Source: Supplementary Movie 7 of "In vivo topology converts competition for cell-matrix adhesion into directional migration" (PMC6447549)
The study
The authors use cephalic neural crest cells from Xenopus laevis embryos to ask how migrating cells integrate two secreted signals, Semaphorin 3A (Sema3A) and the chemokine Sdf1, in culture and in the embryo.

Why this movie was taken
It is the higher-magnification part of a stripe assay. Cells are cultured on a fibronectin stripe next to a fibronectin plus Sema3A stripe. Left panel: no Sdf1. Right panel: a bead soaked in Sdf1 was placed in the Sema3A stripe. In both panels the red vertical line appears to mark the boundary, with the side labelled sema3A on its left. The green SDF1 label is at lower left of the right panel; the bead's exact position is not marked. Cells show green fluorescence and red spots; the paper does not define these colours for this movie (probably a membrane marker and nuclear mCherry). Epifluorescence, 20X objective, one picture every 5 min, 4 h. No scale bar; the movie opens with a title card.

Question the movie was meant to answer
How do neural crest cells behave at the boundary of a Sema3A stripe, with and without an Sdf1 source?

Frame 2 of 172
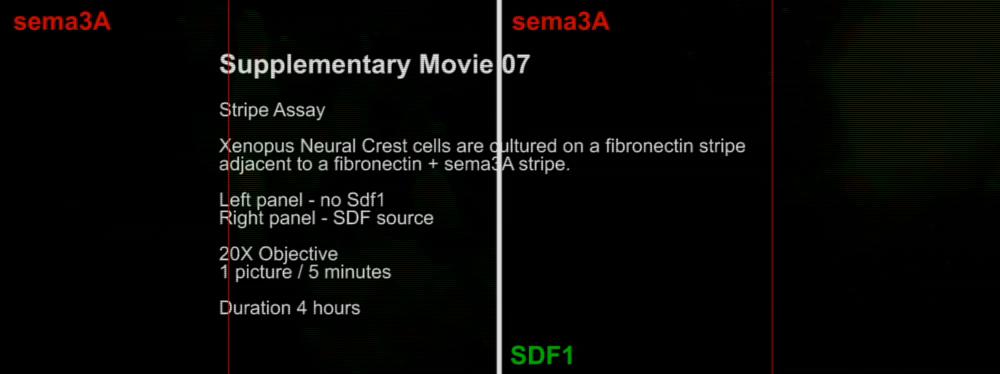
Cephalic neural crest cells from *Xenopus* migrate as a loose, cohesive group. Integrins grip fibronectin, Rac-driven actin assembly pushes out lamellipodia, and contacts between cells suppress inward protrusions, so the rim of the group leads. From other work, Sema3A acts through neuropilin–plexin receptors to weaken protrusion and adhesion, and in the embryo it helps keep crest out of certain tissues. Sdf1, made by neighbouring placodes, acts through Cxcr4 to raise Rac activity and stabilise protrusions facing it.

The assay sets these inputs against each other. Fibronectin lies on both sides of the boundary, so a cell that stops there is probably responding to Sema3A rather than to a lack of substrate. The bead then asks whether Sdf1 can make that inhibitory ground passable, or whether Sema3A still overrides it.

At the start, the crest in the Sdf1 panel appears to be a compact explant on plain fibronectin, its faint continuous signal set back from the boundary, with no cells discernible on the Sema3A side. That fits a group that has not yet dispersed. In the panel without Sdf1, the signal under the title card is too weak to place the cells reliably. Individual protrusions cannot be resolved yet, and one frame cannot show any response to either cue.

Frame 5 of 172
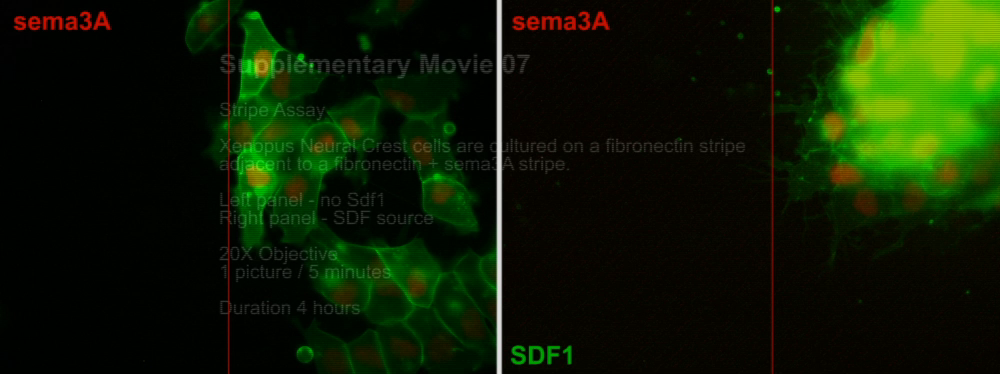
The two groups of crest start at different stages of spreading, which matters for comparing them later. Without Sdf1, the cells have already flattened into a loose sheet: neighbours share membrane-lined contacts around open gaps. Most stop near the boundary, which fits Sema3A limiting protrusion and adhesion there. The limit is not absolute, because one cell lies largely on the Sema3A side and a faint protrusion crosses lower down.

In the Sdf1 panel, the explant is still a thick, piled-up mass, but its rim cells are spreading. They put thin lamellae and branched processes onto the fibronectin, some close to the boundary, and several rim nuclei shift slightly outward as the cells begin to leave the pile. Protrusions also form along the lower margin, so contact inhibition at a free edge could explain this without Sdf1 attraction. No cell body has crossed there.

The overall brightening is the title card fading out, not rising marker expression.

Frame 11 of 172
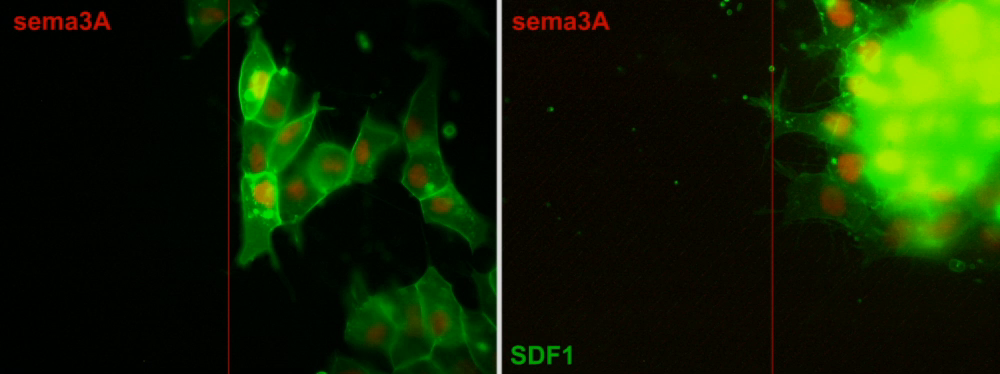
Without Sdf1, the front crest cells have withdrawn from the Sema3A side: the faint protrusion noted earlier retracts, and their margins now line up just inside the fibronectin. This strengthens the reading that Sema3A destabilises protrusions, probably by lowering Rac activity and integrin adhesion. The cell already on the Sema3A side remains near the boundary. Farther back, the sheet loosens as the lower cluster pulls away from the front group, while one cell rounds up around a bar-shaped nucleus, possibly entering mitosis.

In the Sdf1 panel, rim cells keep spreading from the pile. One sends processes to the boundary, broadens them into a lamella, then narrows to a stalk whose branched tip just crosses. Its nucleus barely advances, so this is probing rather than invasion, and the narrowing could reflect partial collapse on Sema3A. A lower neighbour does advance, spreading a lamella to the line. Sdf1 may be sustaining these protrusions, but ordinary explant dispersal explains them equally well so far.

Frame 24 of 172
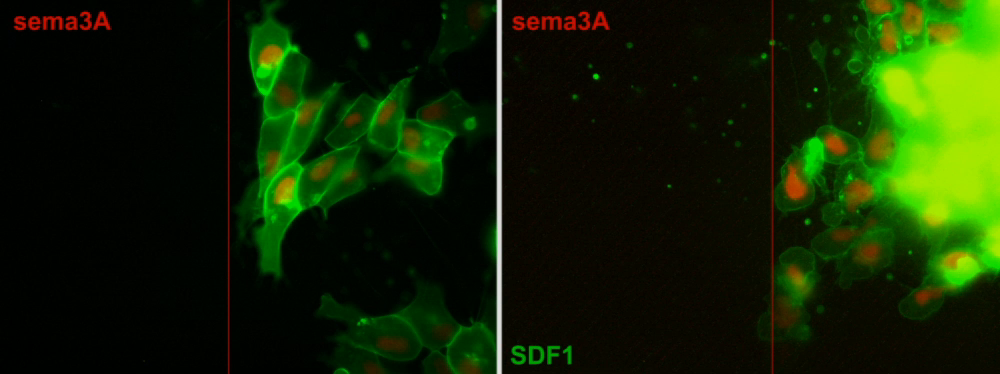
Without Sdf1, Sema3A keeps turning the crest back. A front cell pushes a broad protrusion over the boundary, then withdraws it, and the front ends just inside the fibronectin. Its followers close up into a more connected sheet, so the group remains cohesive while stalled. The rounded cell probably divided, as two smaller nuclei now lie where it was. The cell already on Sema3A leaves view.

With Sdf1, rim cells detach from the pile, and at least two travel down and toward the boundary. One stops beside the line; another, from the lower margin, now spreads a thin lamella across it with its nucleus just inside. This slant toward the labelled Sdf1 side is the first hint of attraction, though dispersal into free space still fits.

Late in the interval, many rim cells abruptly lose their branched lamellae and round up. Because cells well away from the line do this too, Sema3A contact alone is unlikely; contraction during detachment or a culture disturbance could explain it.

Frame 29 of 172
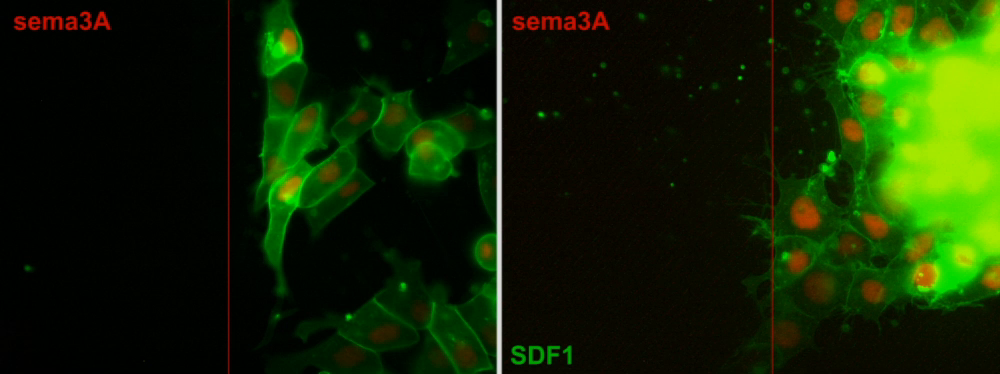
With Sdf1, the crest cells recover from the sudden rounding by spreading again, so their adhesion and actin machinery was only briefly disrupted. Lamellae reappear almost at once around much of the rim, including far from the line, which strengthens a culture-wide disturbance over Sema3A contact as the cause. The cells flatten, their nuclei broaden, and those that seemed to have detached join neighbours into a nearly continuous sheet.

Where this sheet meets the boundary, cells push fine, branched processes onto Sema3A and keep them there over several frames, while their nuclei stay on fibronectin. Sdf1–Cxcr4 signalling may be stabilising these protrusions, but pressure from the crowded explant could also drive them.

Without Sdf1, the front withdraws slightly farther from the line, and its lowest cell thins into a trailing stalk. A cell at the rear gathers into a compact, rounded shape. The lower cluster spreads toward the boundary without crossing, so Sema3A probably limits entry rather than motility generally.

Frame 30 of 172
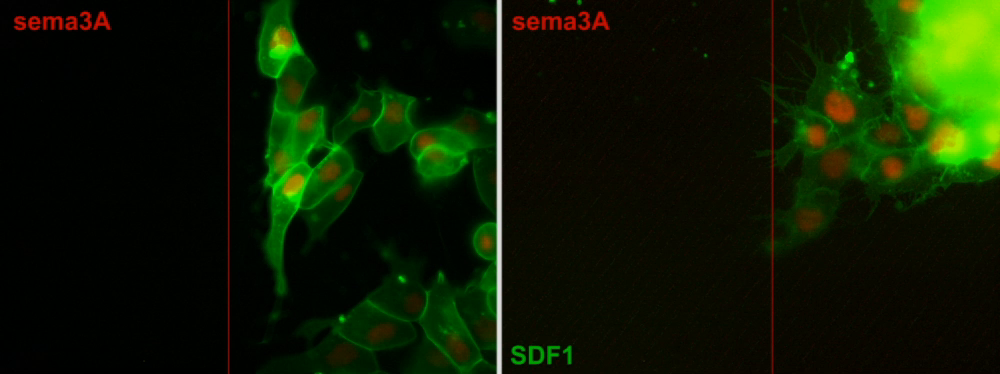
The crest with Sdf1 tightens and keeps its free edges active, but it does not migrate as far as it seems to. Nuclei, the thick explant and loose material all jump together, so the field was repositioned. Most of this jump runs along the boundary, where it does not matter; only about one nucleus width carries the culture away from the drawn line, which stays put. If the line was right before, cells that reach it now are already about that far into Sema3A; if it fits only from here on, some earlier protrusions were counted as crossing too readily.

Allowing for the shared jump, the upper front nuclei slide along the line toward those below, and the lower ones edge slightly toward Sema3A, while neighbours stay in contact. This fits contraction or mutual cohesion. The front cell radiates fine filaments, either filopodia or retraction fibres. Ragged lamellae and spikes also line the lower margin, so protrusion is not confined to the boundary. Outgrowth into free space still fits as well as Sdf1 attraction.

Without Sdf1, the front remains just inside the fibronectin and its lowest cell stays stretched into a thin stalk. A small gap opens between front cells, but no cell enters Sema3A.

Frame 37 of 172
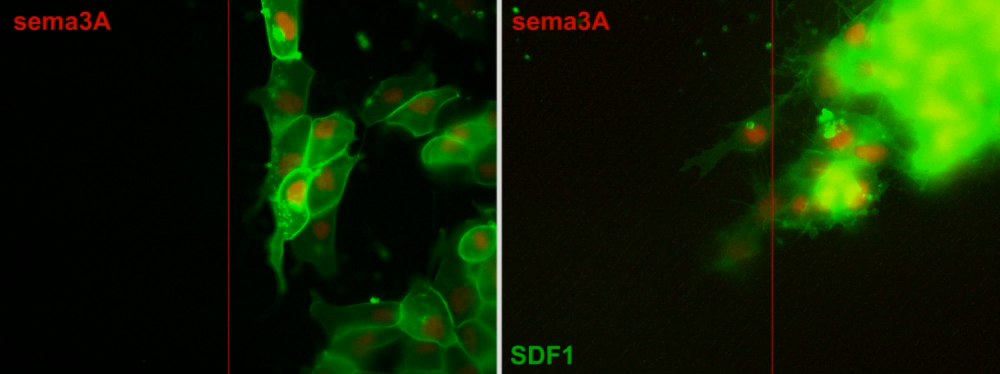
The crest near the labelled Sdf1 side has switched from probing to moving cell bodies past the drawn boundary. The lower cell, which earlier came out from the explant's lower rim, carries its nucleus across first, but its sharp lamella gives way to a blurred, rounded outline, so it is probably rising off the substrate. One frame later the upper front cell, breaking away from its neighbours, takes its nucleus just over the line and ends polarised, with a branched lamella ahead and a thin tail behind. Followers trail in the same downward slant; one nucleus reaches the line, while a thick pair bulges from the explant and joins them, opening a cleft behind.

The field shift carried the culture away from the line, so it cannot have produced these crossings. They strengthen the case for Sdf1–Cxcr4 signalling sustaining Rac-driven protrusion over Sema3A, but crowding and dispersal could contribute, and the blurring suggests that grip there is still weak.

Without Sdf1, crest cells still rearrange: one front nucleus shifts along the boundary and the lower cluster edges forward. None enters Sema3A, so the block is directional, not general immobility.

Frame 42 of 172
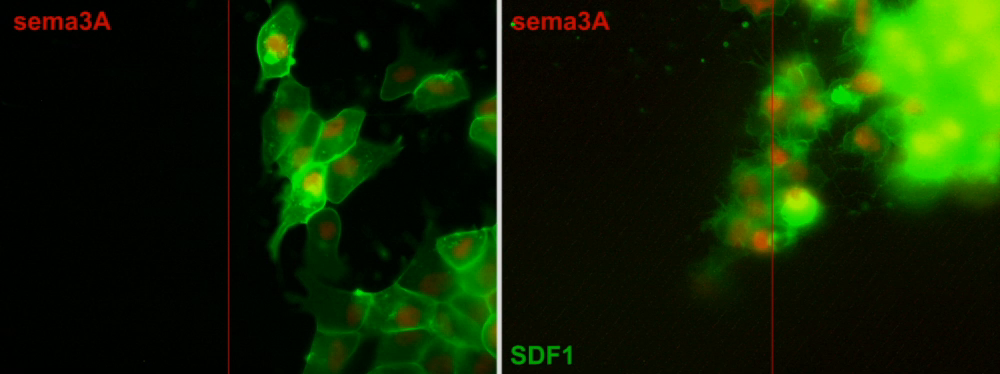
The crest with Sdf1 now advances past the drawn boundary as a connected stream, while its lone pioneer fails. The upper front cell reverses: its nucleus slips back over the line and it rejoins cells beside the explant, so its crossing in my last note was transient. Lower down, several nuclei move to or beyond the line behind the faint leading cell, and a thick, rounded cell travels with them. Upper rim cells also approach the line as a group. A gap opens behind the stream, crossed by fine threads, probably retraction fibres, so pushing from the explant is now a weaker explanation. Sdf1–Cxcr4 signalling may be sustaining protrusions that neighbour contacts help orient, though dispersal remains possible.

Without Sdf1, a front cell extends a thin protrusion whose tip just crosses the line, then loses it within a frame. The front edge pulls back slightly, the top cell separates, and a rear cell stretches to meet the lower cluster. Brief contact with Sema3A is thus allowed but not sustained, and motility is redirected along and behind the boundary.

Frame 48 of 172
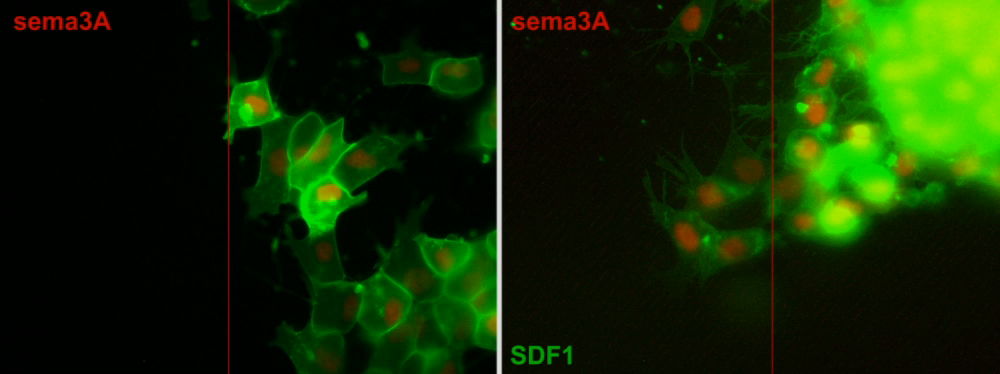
The crest exposed to Sdf1 now holds ground past the drawn line as a connected group. After an abrupt first step, its front nuclei advance steadily, and four flattened cells end beyond the line with spiky lamellae at their free edges and close contacts behind. Higher up, another cell crosses separately and keeps going. Persistent spreading suggests Sdf1–Cxcr4–Rac signalling offsets Sema3A's weakening of protrusion and adhesion. Thick, rounded cells leave the explant and gather behind the front, so recruitment or crowding may contribute, and several upper rim cells fall back. Travel is mainly straight across rather than toward the Sdf1 label, so direction alone does not prove chemotaxis. The faint cell that crossed first gains no more ground: in its place a featureless blur lies somewhat nearer the line, and the group passes it. It probably rounded and lifted off, so reaching Sema3A first did not give it lasting grip.

Without Sdf1, the front cluster's trailing stalk retracts. The top cell migrates down to the boundary and sends a thin process well past the line for about two frames; this is then replaced by a short, broad one at the line, and the body stops. Protrusion onto Sema3A is possible, but the body does not follow it.

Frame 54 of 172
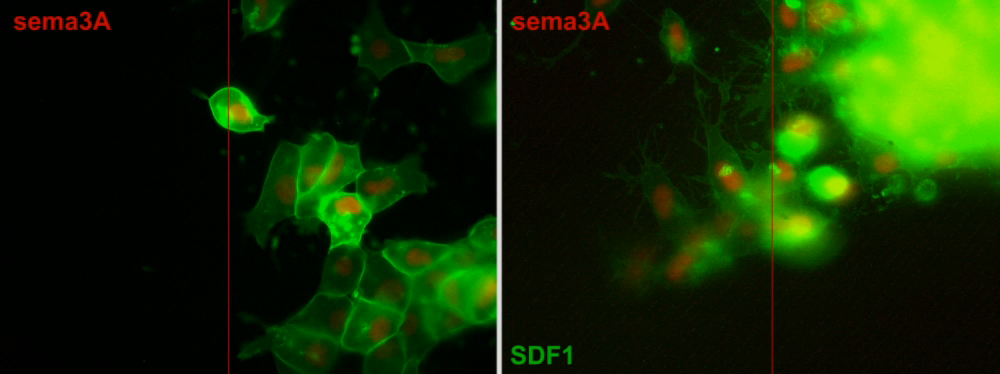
With Sdf1, the crest is now feeding new cells across the drawn line instead of relying on its first front group. A rim cell carrying a bright granule beside its nucleus crosses at a steady pace, with a broad lamella ahead, slanting toward the Sdf1 label, and a similar cell reaches the line behind it. Higher up, the earlier crosser travels out of view and another cell takes its place. Repeated polarised crossings favour Sdf1–Cxcr4 signalling sustaining Rac-driven protrusion. The slant fits chemotaxis better than my last note's straight-across travel, though open space lies that way too. Progress is uneven: one front cell slides back to the line. Thick, rounded cells separate from the explant, so the stream is probably not simply pushed from behind.

Without Sdf1, the boundary cell partly crosses, extends a process, then withdraws it and contracts into a compact body straddling the line, with only short protrusions. Sema3A thus seems to limit spreading more than contact, while the main cluster stays back.

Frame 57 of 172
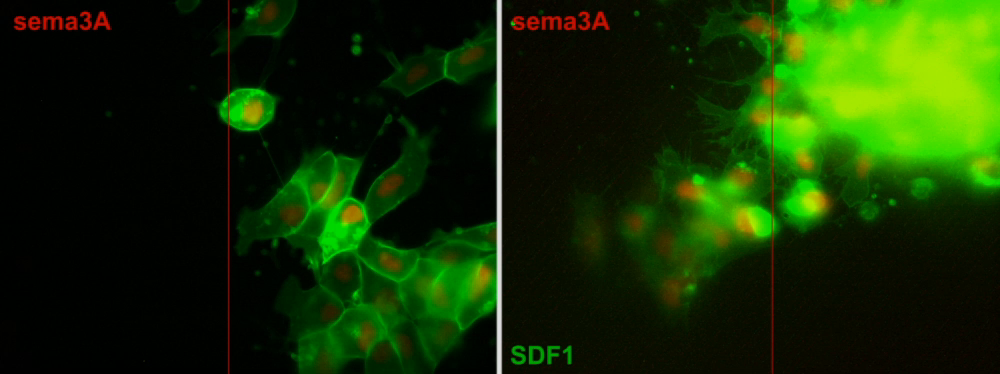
The crest with Sdf1 is now moving as a body: front, followers and explant edge all shift toward or past the drawn line, while loose material beside the explant hardly moves. The first granule-bearing cell goes deeper, the second carries its nucleus across early in the interval, and a thick, rounded cell follows steadily. That cell shows little lamella of its own, so neighbours probably carry or pull it through cell contacts. The leading nuclei spread apart, one toward the Sdf1 label, and rim cells higher up bring nuclei to or over the line behind spiky lamellae. This fits Sdf1–Cxcr4 signalling sustaining protrusion on Sema3A, but the advancing explant edge revives crowding as a contributor, which I discounted too readily. The lone upper cell is suddenly absent, its fate unseen.

Without Sdf1, the straddling cell loses its outward process and its nucleus shifts back into fibronectin. The top cell, however, pushes a protrusion over the line, so entry of an edge is still possible late on, while a cluster cell elongates along the stripe instead of crossing.

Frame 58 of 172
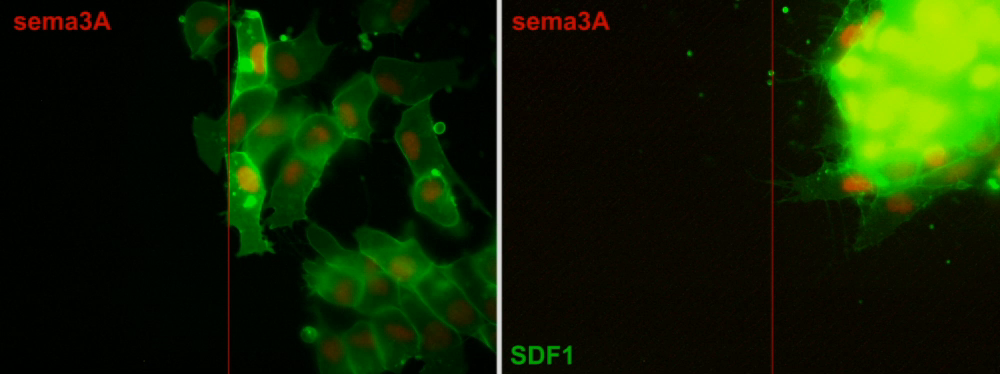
The crest has not retreated here: the recording has almost certainly restarted. Both cultures change completely in one step, and no cell could re-pile, detach and re-establish contacts in a single interval. The arrangement matches the opening: without Sdf1, a loose sheet with one cell largely on Sema3A and a faint protrusion across the line; with Sdf1, a thick explant with its nuclei still on fibronectin. The disappearance of the advancing Sdf1 group is therefore not collapse on Sema3A.

The return lets start and end be compared. Without Sdf1, crest that began beside the boundary ended still there or slightly back, despite constant rearrangement. With Sdf1, crest that began farther away, with only spiky rim processes reaching the line, ended with several nuclei beyond it. That supports Sdf1–Cxcr4 signalling counteracting Sema3A, although the field's mid-movie repositioning and the different starting stages keep the comparison imperfect.

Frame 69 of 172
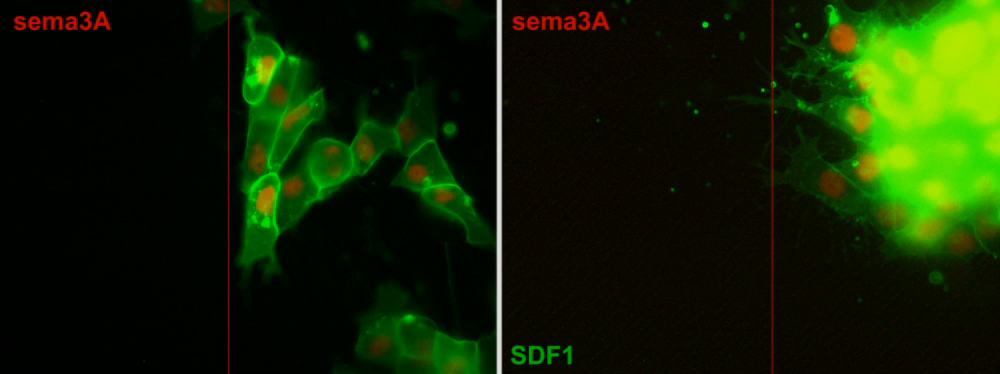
The same recording is replaying, so this is a second look at early behaviour rather than an independent repeat. Without Sdf1, the crest gives ground at its edge and body together: the protrusion over the line stays broad for the first two frames, then becomes ragged, shrinks to a nub and disappears, and over the same frames its nucleus moves steadily deeper into fibronectin. Sema3A may therefore weaken adhesion under the whole front cell as well as collapse its leading edge. The lone cell on Sema3A leaves view along the boundary, so its loss is not evidence of repulsion. The rounded cell keeps its bar-shaped chromatin for several frames, which supports a metaphase plate.

With Sdf1, a dim-nucleus cell from the explant's lower rim overtakes a brighter neighbour, advancing quickly at first, then slowing while its lamella spreads to the line. Leadership therefore changes between rim cells. Higher up, another cell's lobed lamella narrows into a stalk reaching just past the line while its nucleus lags, so there is still no invasion; contact-guided dispersal explains this as well as Sdf1 attraction.

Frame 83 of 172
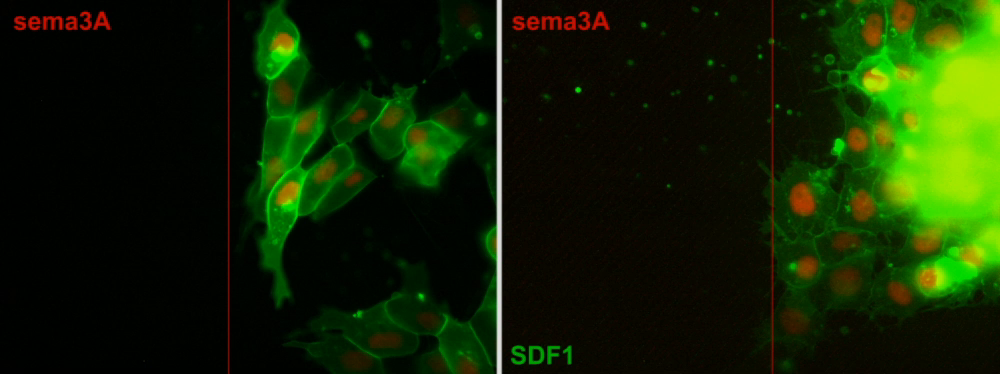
With Sdf1, the crest hands leadership to a new cell instead of advancing one fixed front. The dim-nucleus leader draws its lamella and nucleus back into the rim, while an upper bright-nucleus cell, starting slowly and then speeding up, follows the explant edge down and toward the line with a follower behind. Another dim-nucleus cell emerges from the explant's lower rim and travels to the line. I earlier called such cells detached; this look shows they largely keep contact. The explant's lower edge hardly shifts, so they are migrating past it, which fits Sdf1 attraction or contact-guided dispersal. Near the end, branched margins briefly turn smooth, then spread again within about two frames while contacts persist, pointing to a passing disturbance rather than Sema3A collapse. Nuclei remain on fibronectin.

Without Sdf1, a front protrusion crosses broad, thins to a branched spike and vanishes. Its nucleus barely advances and is already moving back while the spike still reaches past the line, so the body withdraws before the edge is lost, which suggests weak grip. Ragged processes then keep probing up to the line. The rounded cell resolves into two small nuclei that move apart as a gap opens between them, confirming division: crest held behind the boundary still divides and rearranges.

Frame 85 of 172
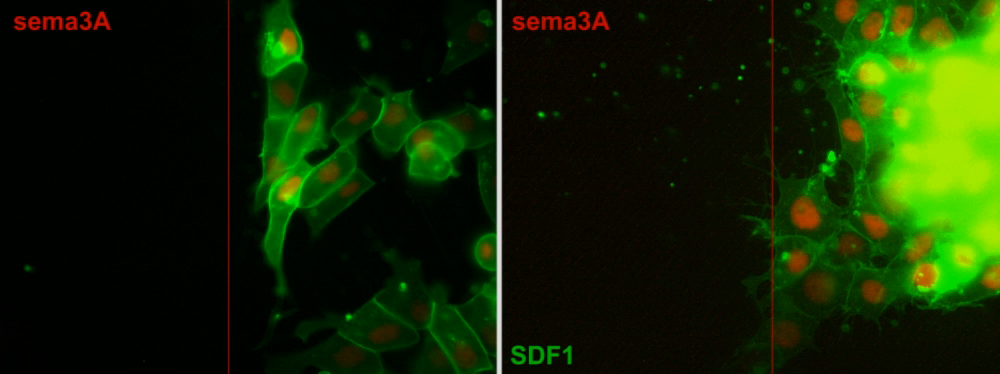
With Sdf1, the crest builds up at the boundary: protrusions cross first and followers close the gap, while the front nuclei stay on fibronectin. Spikes that were short and sparse lengthen over two frames into branched processes reaching past the drawn line. The upper front cell's nucleus slides along the line and slightly back, so protrusion is not yet pulling its body forward. Two cells along the lower margin move steadily toward the boundary and narrow the distance to the cells ahead. The thick explant barely shifts, so they are probably crawling rather than being pushed. Sema3A may be slowing the front while Sdf1–Cxcr4 signalling sustains its protrusions, though recovery after the disturbance would also renew spreading. A cell behind the front moves away from the line as a hole widens between neighbours, so the sheet reshuffles internally.

Without Sdf1, the lowest front cell's ragged protrusion thins to a stalk within fibronectin, and a rear cell rounds up.

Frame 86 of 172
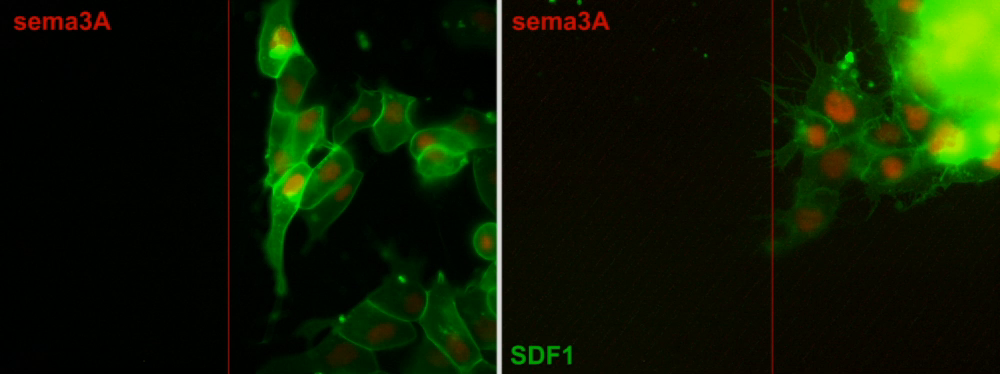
The crest with Sdf1 contracts into a tighter front group while its lower margin stays protrusive. This is the same single-step field repositioning seen on the first pass, so the bulk displacement is not migration; it runs mostly along the boundary, with a smaller part away from the drawn line.

Measured against one another, the upper front nuclei slide along the line toward those below, while the lower ones edge toward Sema3A, so the group shortens along the boundary. The largest-nucleus cell fans long, straight filaments away from its neighbours, opposite to its nucleus's relative movement. That favours retraction fibres over the filopodia I had left equally likely. A gap now separates this cell from the explant rim above, so contacts probably loosened there while those below held. Actomyosin contraction and cohesion explain this without invoking Sdf1.

Without Sdf1, a hole opens between front cells and the lowest keeps its thin stalk along the boundary. Contacts remodel, but no cell enters Sema3A.

